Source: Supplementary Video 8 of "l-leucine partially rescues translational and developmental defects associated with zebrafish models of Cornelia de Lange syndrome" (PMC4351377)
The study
The authors inject 1- to 2-cell zebrafish embryos with morpholinos that lower cohesin-related proteins (rad21, smc3, or the loader nipbla/b) or with a random control morpholino. They raise the embryos in medium with L-leucine, or with D-leucine as the inactive control, plus glutamine, and examine growth, development and protein synthesis.

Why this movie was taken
It belongs to a set of supplementary videos used to observe the heartbeat. It is a single-panel view of the head and front of the body of one embryo in ordinary brightfield, described in the text as a stereoscope. There is no fluorescent marker; dark areas and the yellow-brown tone are not reporter signals. The file has about 285 frames of 640 by 480 pixels. No label, clock or scale bar is visible in the supplied frames, and age, frame interval and scale are not stated. Which morpholino and which leucine form this embryo received is not stated, so its group is unsure.

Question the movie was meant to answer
Does the heart of this embryo beat, and how fast and how regularly?

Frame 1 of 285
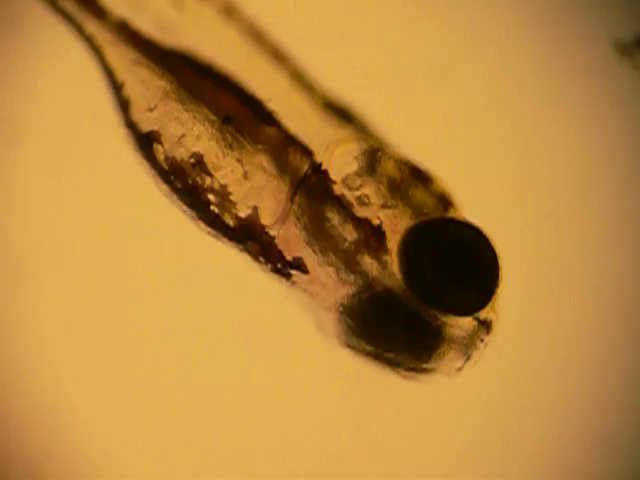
This embryo's heart is a two-chambered pump lying under the throat, between the front of the yolk and the jaw. In zebrafish generally, pacemaker cells where the veins enter the atrium fire spontaneously. Excitation crosses the atrium, pauses at the atrioventricular canal, then triggers the ventricle, which ejects blood through the elastic outflow tract to the gill arches and body. The movie asks whether this rhythm exists here, and how fast and regular it is. Cohesin and its loader help control gene expression, and their loss can impair heart development and protein synthesis; L-leucine, which stimulates translation through TORC1, is tested as a rescue. This embryo's treatment is unknown, so it cannot yet be assigned to either outcome.

Development is well advanced: the eyes are densely pigmented, the ear behind the nearer eye holds two otoliths, and branched melanophores cover the yolk's underside. The embryo is probably several days old, with the remaining yolk still feeding it. The pinkish tissue ahead of the yolk's curved front margin is the likely heart region, perhaps tinted by blood. No gross swelling of the pericardium is obvious, although chamber walls are not resolved. A single frame cannot show whether the heart is contracting.

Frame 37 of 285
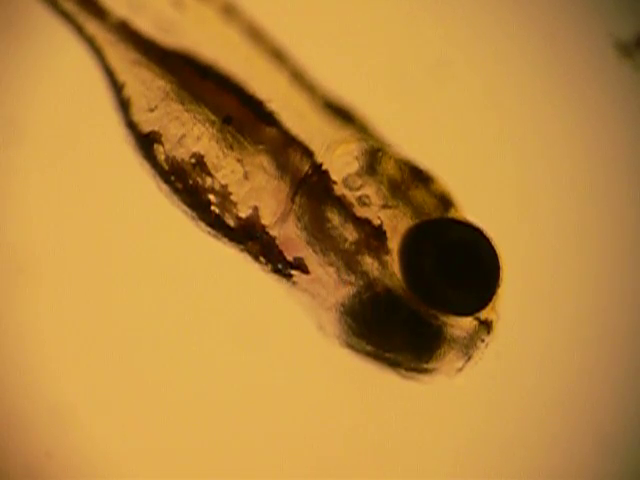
The heart is beating, and frame 37 catches its rear chamber, probably the atrium, squeezing. This chamber is the blood-tinted wedge between the yolk's front margin and the throat. Its dorsal end has gone pale while the tint has gathered into a compact redder patch lower down, as expected when muscle contracting from the venous end pushes red cells ahead of it. At frame 1 the tint is spread more evenly through the wedge, which fits a filled chamber. The same dorsal paling comes at about frames 4, 15, 26 and 37, so roughly 11 frames separate contractions.

The eyes and yolk pigment move far too little to explain this, so the change belongs to the heart. In other zebrafish embryos contraction also starts at the inflow and spreads through the atrium before the ventricle (PMC3473062). The muscle wall itself isn't resolved; the moving edge of the blood shows the squeeze. The frame interval is unknown, so the rate can only be given in frames.

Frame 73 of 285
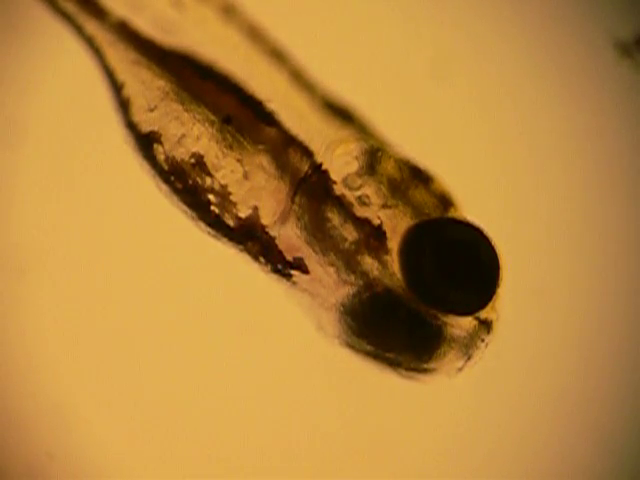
The heart completes about three more beats and returns to much the same contracting state. The probable atrium's dorsal end pales near frames 37, 48, 60 and 71, again about 11 frames apart, so the redder patch at 37 was a passing phase of each beat and not steady pooling. At frame 73 the contraction has gone further than at 37: the remaining tint is pressed into the chamber's ventral end, beside the yolk pigment, while the tissue above it is pale.

A second area joins in. The tissue just ahead of the tip of the yolk pigment, toward the jaw, is at its palest around 73 and reddens a few frames after each atrial squeeze, so it is probably the ventricle or its outflow receiving blood. The pigment hides the junction between the two, which leaves their identities likely, not certain. Larvae five to seven days old elsewhere average close to 190 beats per minute (PMC11413934); an 11-frame cycle would give about 163 at 30 frames per second but about 81 at 15, so the rate can't be compared yet.

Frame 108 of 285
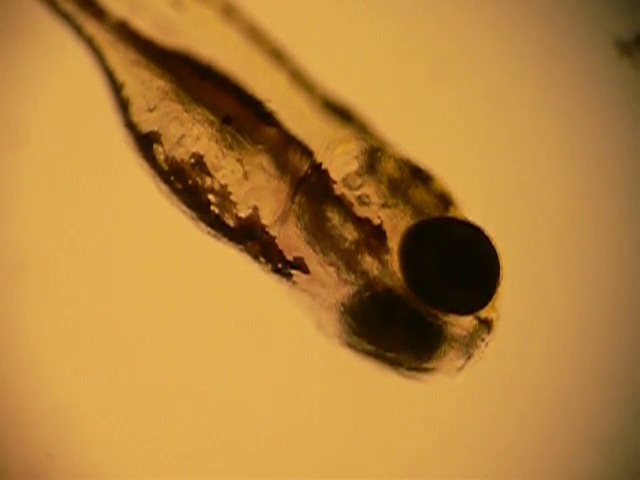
The heart keeps its rhythm, contracting near frames 82, 93 and 104. Each time the dorsal end of the probable atrium pales first, the blood tint crowds toward its ventral end, and the tissue ahead of the yolk pigment reddens about five frames after the dorsal end was palest. Frame 108 falls late in this sequence: the ventral end is giving up its tint and the forward tissue, probably ventricle or outflow, is filling.

The jaw and snout make no matching opening and closing movements, so breathing or swallowing doesn't drive the cycle. The spacing stays close to 11 frames, and every atrial squeeze is followed by one forward filling, which argues against skipped or blocked beats here.

The embryo's intact, clear tissues would not by themselves show that circulation works, because zebrafish at this stage take up oxygen by diffusion and can survive without a working heart (PMC5944013). The repeated shift of tinted blood is the better evidence.

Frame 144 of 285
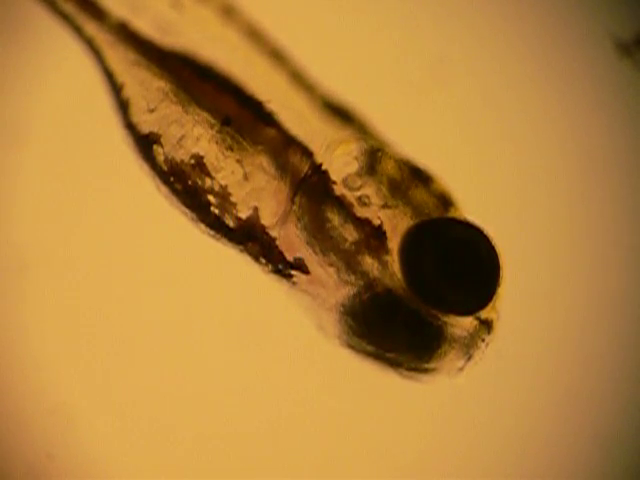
The heart contracts three more times, near frames 115, 126 and 137, holding its period of about 11 frames. The redder look beside the yolk at 114, 126 and 138 comes from the contraction itself: as the probable atrium squeezes, its dorsal end empties and the red cells are packed into a smaller, denser patch. The paler look at 120 and 132 is the chamber after that blood has moved on, when the tissue ahead of the yolk pigment is at its reddest. Blood therefore alternates between the two places.

Frame 144 belongs to the refilling phase. The atrium's ventral end is near its palest and tint is returning dorsally, toward the veins, while the forward tissue still holds some of the blood it just received. That fits a healthy order of events, with the atrium reloading while the next chamber is full or ejecting, although the ventricle's wall can't be followed and ejection into the gill arteries isn't seen.

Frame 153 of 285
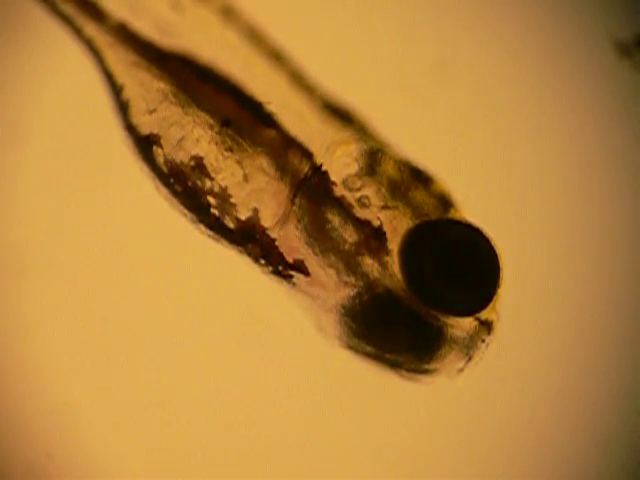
One whole contraction of the probable atrium passes here. It is full at frames 144 to 146, with tint building through the wedge beside the yolk. At 147 and 148 the blood crowds toward the middle of the chamber as its dorsal end, nearest the venous inflow, goes pale. By 150 and 151 the tint is pressed against the ventral end, beside the yolk pigment. It then fades there at 152 and 153, in the same frames in which the tissue ahead of the pigment reddens, so the blood has been handed forward to what is probably the ventricle or its outflow. By then the dorsal end is already refilling.

The wave takes about five frames to travel down the chamber, a little under half of the 11-frame cycle. Such a sweep is expected when excitation starts at the venous inflow and spreads along the atrial muscle. The body drifts slightly as one piece, but drift can't make one end of the heart pale while the other reddens.

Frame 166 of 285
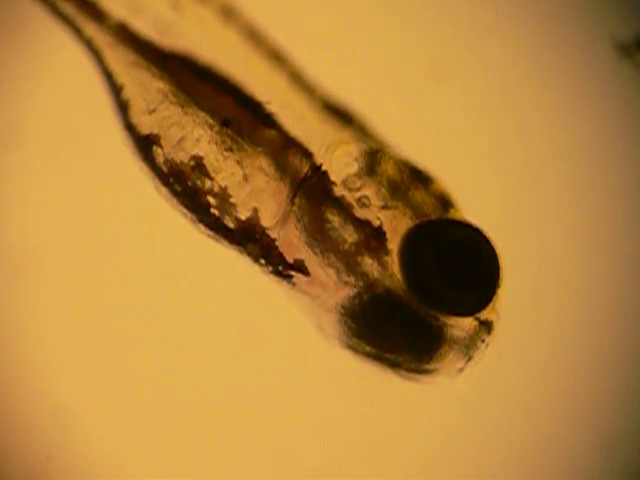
The heart goes through a little more than one cycle. At frame 153 the tissue ahead of the yolk pigment, probably ventricle or outflow, is near its reddest. It pales as the atrium refills, the atrium contracts around 159 to 160, and the forward tissue is filled again by 165. Frame 166 comes about two frames later in the cycle than 153, so the picture is nearly the same, with the atrium's ventral end emptied and tint starting to return from above. The atrium does not hold more blood than at 153.

The moving tint is probably haemoglobin in red cells. Zebrafish lacking the cohesin subunit rad21 lose runx1 from the posterior blood-forming mesoderm, and comparable cohesin-null embryos arrest by about two days without circulation (PMC11317101). Moving blood in this older embryo argues against so complete a loss. It doesn't identify the treatment, because morpholinos often leave partial function.

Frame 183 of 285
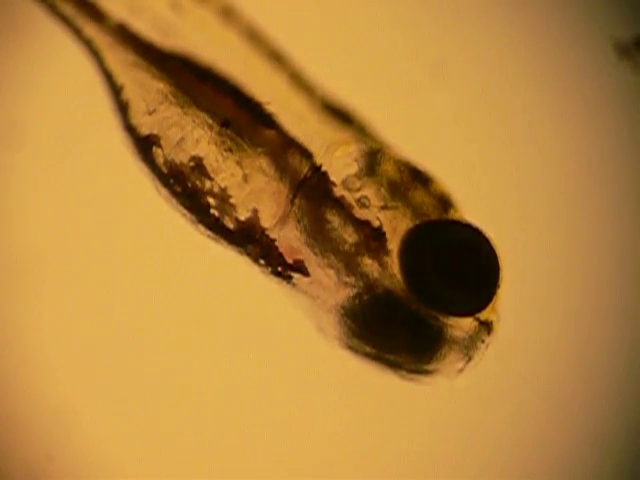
The probable atrium is caught near the end of a contraction at frame 183, not in a full phase. Its dorsal part is pale, and its blood is squeezed into a small, redder patch at the ventral end beside the tip of the yolk pigment. The tissue just ahead, toward the jaw, is near its palest, so it has not yet received this blood. Frame 166 was the opposite, with the ventral end emptied and the forward tissue filled. In a two-chambered heart such opposite states mark different moments of one cycle.

Two contractions begin in this interval, with dorsal paling near frames 170 and 181. Their 11-frame spacing matches the earlier beats, so the heart's pacemaker has kept a steady rhythm over more than half of the movie. The snout and jaw show no rhythmic opening or closing that could press on the heart at this pace.

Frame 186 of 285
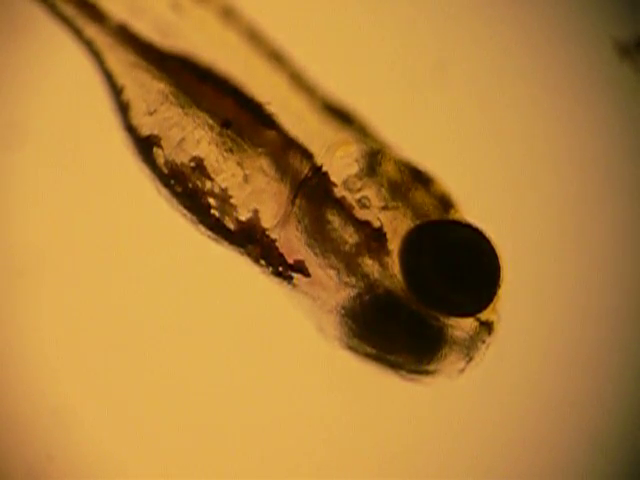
Blood passes forward out of the probable atrium across these four frames. At 183 and 184 the tint is packed against the chamber's ventral end and the tissue ahead of the yolk pigment is pale. At 185 and 186 the ventral end clears while the forward tissue reddens, each changing by about eight percent in brightness, many times the frame-to-frame flicker of neighbouring tissue. The opposite changes, so close together in time, fit the last of the atrial blood crossing to the ventricle or its outflow.

The handover takes two to three frames, roughly a quarter of the cycle, while the dorsal end of the atrium has already begun to redden again from the venous side. The chamber therefore starts refilling behind the wave before its front end has finished emptying. The yolk pigment covers the junction, so the valve and the blood stream between the chambers aren't seen.

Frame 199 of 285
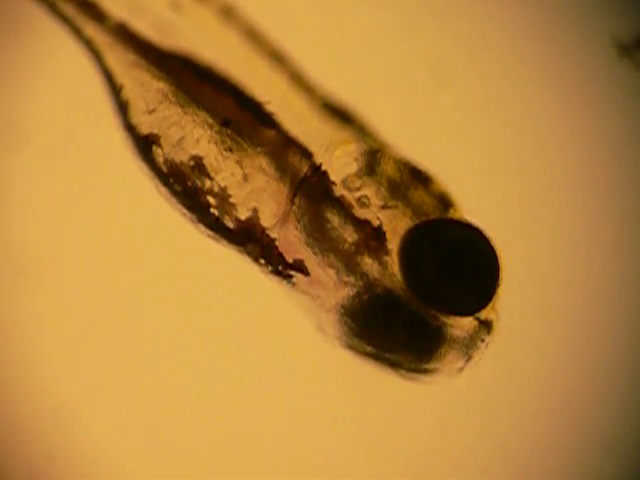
The heart completes one more beat and starts to refill. The atrium reloads after frame 186, its dorsal end pales near 192, the tint gathers at its ventral end around 194, and the tissue ahead of the yolk pigment is reddest near 198. At 199 the forward tissue still holds blood and the atrium's ventral end is pale, almost the arrangement seen at 186. The two frames look similar because they lie about one cycle apart, with 199 a little later in the cycle.

The contraction is therefore neither missing nor slow; each phase lasts only a few frames and shows as a small change in tint through pigmented skin. The embryo drifts slightly while this happens, but eye, throat and yolk move together, so the sequence within the heart isn't made by drift. Only a very slight rocking of the body follows the beat, as expected for a small heart in a much larger body.

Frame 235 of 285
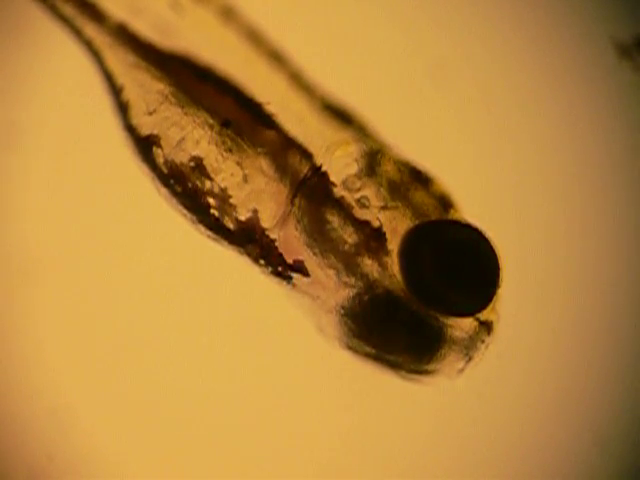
The probable atrium is full at frame 235, just before its next contraction: tint extends through the wedge beside the yolk up to its dorsal end, while the tissue ahead of the yolk pigment has lost much of the blood it held. This differs from frame 183, when a smaller patch marked an atrium already squeezed.

Three contractions come in this interval, near frames 203, 214 to 215 and 226, spaced by 11 frames to within a fraction of a frame. No beat is dropped or doubled, and each is followed by one filling of the forward tissue. So even a rhythm suggests pacemaker cells firing steadily and every impulse being conducted on to the next chamber. Tint changes are about as strong as in the first beats, so there is no sign of the heart tiring, although tint is only a rough guide to how much blood is moved.

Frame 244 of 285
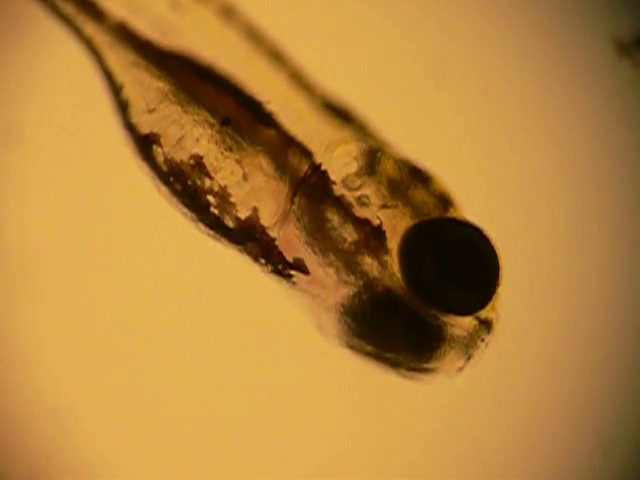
One full beat runs its course. The atrium, filled at frame 235, starts to squeeze at 236, and its dorsal end is palest near 237. Its blood is pressed into the ventral end by 238 to 239, and the tissue ahead of the yolk pigment, probably ventricle or outflow, is reddest around 242. Tint has meanwhile returned to the atrium's dorsal end, so by 244 refilling is well under way, with the ventral end still pale and the forward tissue keeping some of its blood.

The handover is a quick contraction and not a gradual seep: the wave travels down the atrium in about five frames, and the forward tissue then fills within about four and loses its tint more slowly. Ventricular emptying, or the slow recoil of an elastic outflow tract, could each explain that slower fade. The pigment over the junction keeps these from being told apart.

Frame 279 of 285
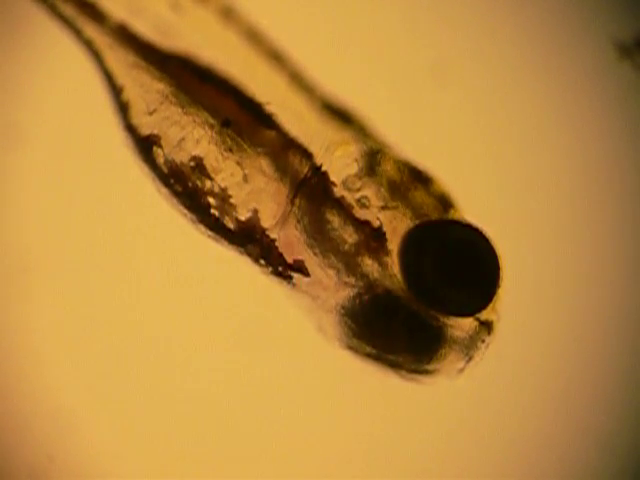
The heart beats three more times, with atrial contractions near frames 248, 259 and 270, and at 279 the next is just beginning. The tint at 279 is dense beside the yolk because the atrium has refilled and is starting to pack its blood ventrally; the tissue ahead of the yolk pigment has mostly emptied. Frames 256 and 267 fall in the refilled phase before a contraction, while at 273 the atrium's upper part is pale because its contraction is nearly complete.

The 11-frame period is unchanged from the start of the movie, and no pause appears. About 25 contractions have now passed, enough to call the rhythm regular. The body slides a little and back during this interval, all parts together, and the beat continues through it without a change in timing. Contraction strength stays unmeasured because the chamber walls aren't outlined, and the embryo's treatment can't be inferred.

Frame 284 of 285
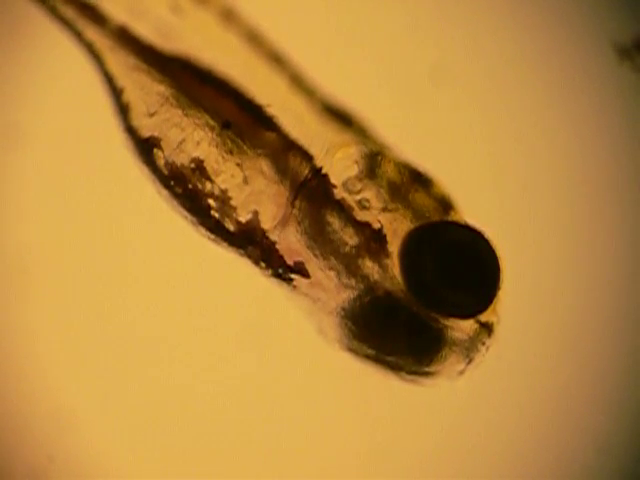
The probable atrium contracts and nearly completes its emptying as the movie ends. At frames 279 and 280 its blood gathers into a dense patch as the dorsal end goes pale. By 282 and 283 the patch is pressed against the ventral end, beside the yolk pigment, with pale tissue above it. At 284 the ventral end begins to fade and the tissue ahead of the pigment begins to redden, so blood is starting to arrive in the ventricle or its outflow. Brightness of the whole field shifts here too, but it can't make the two ends of one chamber change in opposite directions.

This is the 26th contraction. They have come every 11.1 frames on average, varying by about two percent, and each earlier one was followed by one forward filling. The heart beats, and its rhythm is regular. Beats per minute can't be given without the frame rate, and contraction strength and the embryo's treatment stay unknown.

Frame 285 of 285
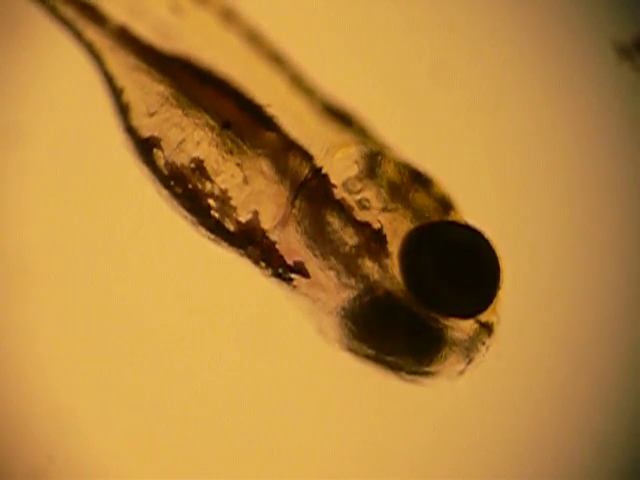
Blood is still moving forward in this last single-frame step. The ventral end of the probable atrium, beside the yolk pigment, loses more of its tint, and the tissue ahead of the pigment gains some. Both changes exceed the usual flicker of neighbouring tissue, and they go in opposite directions, so the slight dimming of the whole field doesn't explain them. The same step appeared in earlier beats once the contraction wave had reached the front of the atrium.

The atrium's dorsal end already carries tint again, which means it has begun to reload from the veins. The movie therefore stops in the middle of a beat, in step with the rhythm held since the start, and nothing suggests that the heart is slowing or pausing.

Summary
The zebrafish heart fills its atrium from veins beside the yolk, passes blood to the ventricle, and ejects it toward the gills and body, paced by cells at the venous inlet. In this well-pigmented embryo the heart beats throughout. The probable atrium, a blood-tinted wedge between the yolk's front margin and the throat, contracts as a wave. Its dorsal end pales first, the blood is pressed into its ventral end over about five frames, and then that end clears while the tissue ahead of the yolk pigment, probably ventricle or outflow, reddens. The dorsal end is by then refilling. Frames 144 to 153, 183 to 186 and 279 to 285 show this most clearly. The local tint changes by roughly ten percent, far above flicker in neighbouring tissue. The body only drifts slightly, as one piece. The muscle walls aren't resolved, and pigment hides the junction between the two areas, so their names are likely, not proven.

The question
The heart beats, and it beats regularly. The movie holds 26 contractions, from about frame 4 to frame 280, spaced 11.1 frames apart on average. Intervals vary by about 0.2 frame, or two percent, which is close to the timing error, so true variation may be smaller. There is no pause, dropped beat or drift in rate, and the tint change is as strong at the end as at the start. The rate per minute is not answered, because the frame rate is unknown: it would be about 163 at 30 frames per second and about 81 at 15. Control larvae aged five to seven days in another study averaged 188 (PMC11413934). Strength of contraction is not measured, and the movie alone doesn't say whether a morpholino or leucine affected the heart.

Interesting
First, every squeeze of the rear chamber is followed, about five frames later, by one filling of the forward tissue; only the last filling is cut off by the end of the movie. This one-to-one order argues against conduction block between chambers. Confidence is high for the order and moderate for the chamber names. A heart-muscle reporter with high-speed imaging would outline both chambers.

Second, the heart cavity is not visibly swollen, whereas several other embryos in this video set have greatly swollen ones. Two of those show a cycle of about 22 frames or a little longer, so if the frame rate was the same they beat at about half this rate; another swollen one cycles in about 11 frames, so swelling and slowing don't always go together. Confidence is high for the frame counts and low for any cause, as treatments aren't labelled. Rate and pericardial area measured in known groups would test it.

Third, the tint that moves with each beat is probably haemoglobin in red cells, so blood formation was not abolished. Confidence is moderate, because chamber thickness also changes the tint. o-Dianisidine staining or a gata1 reporter would test it.

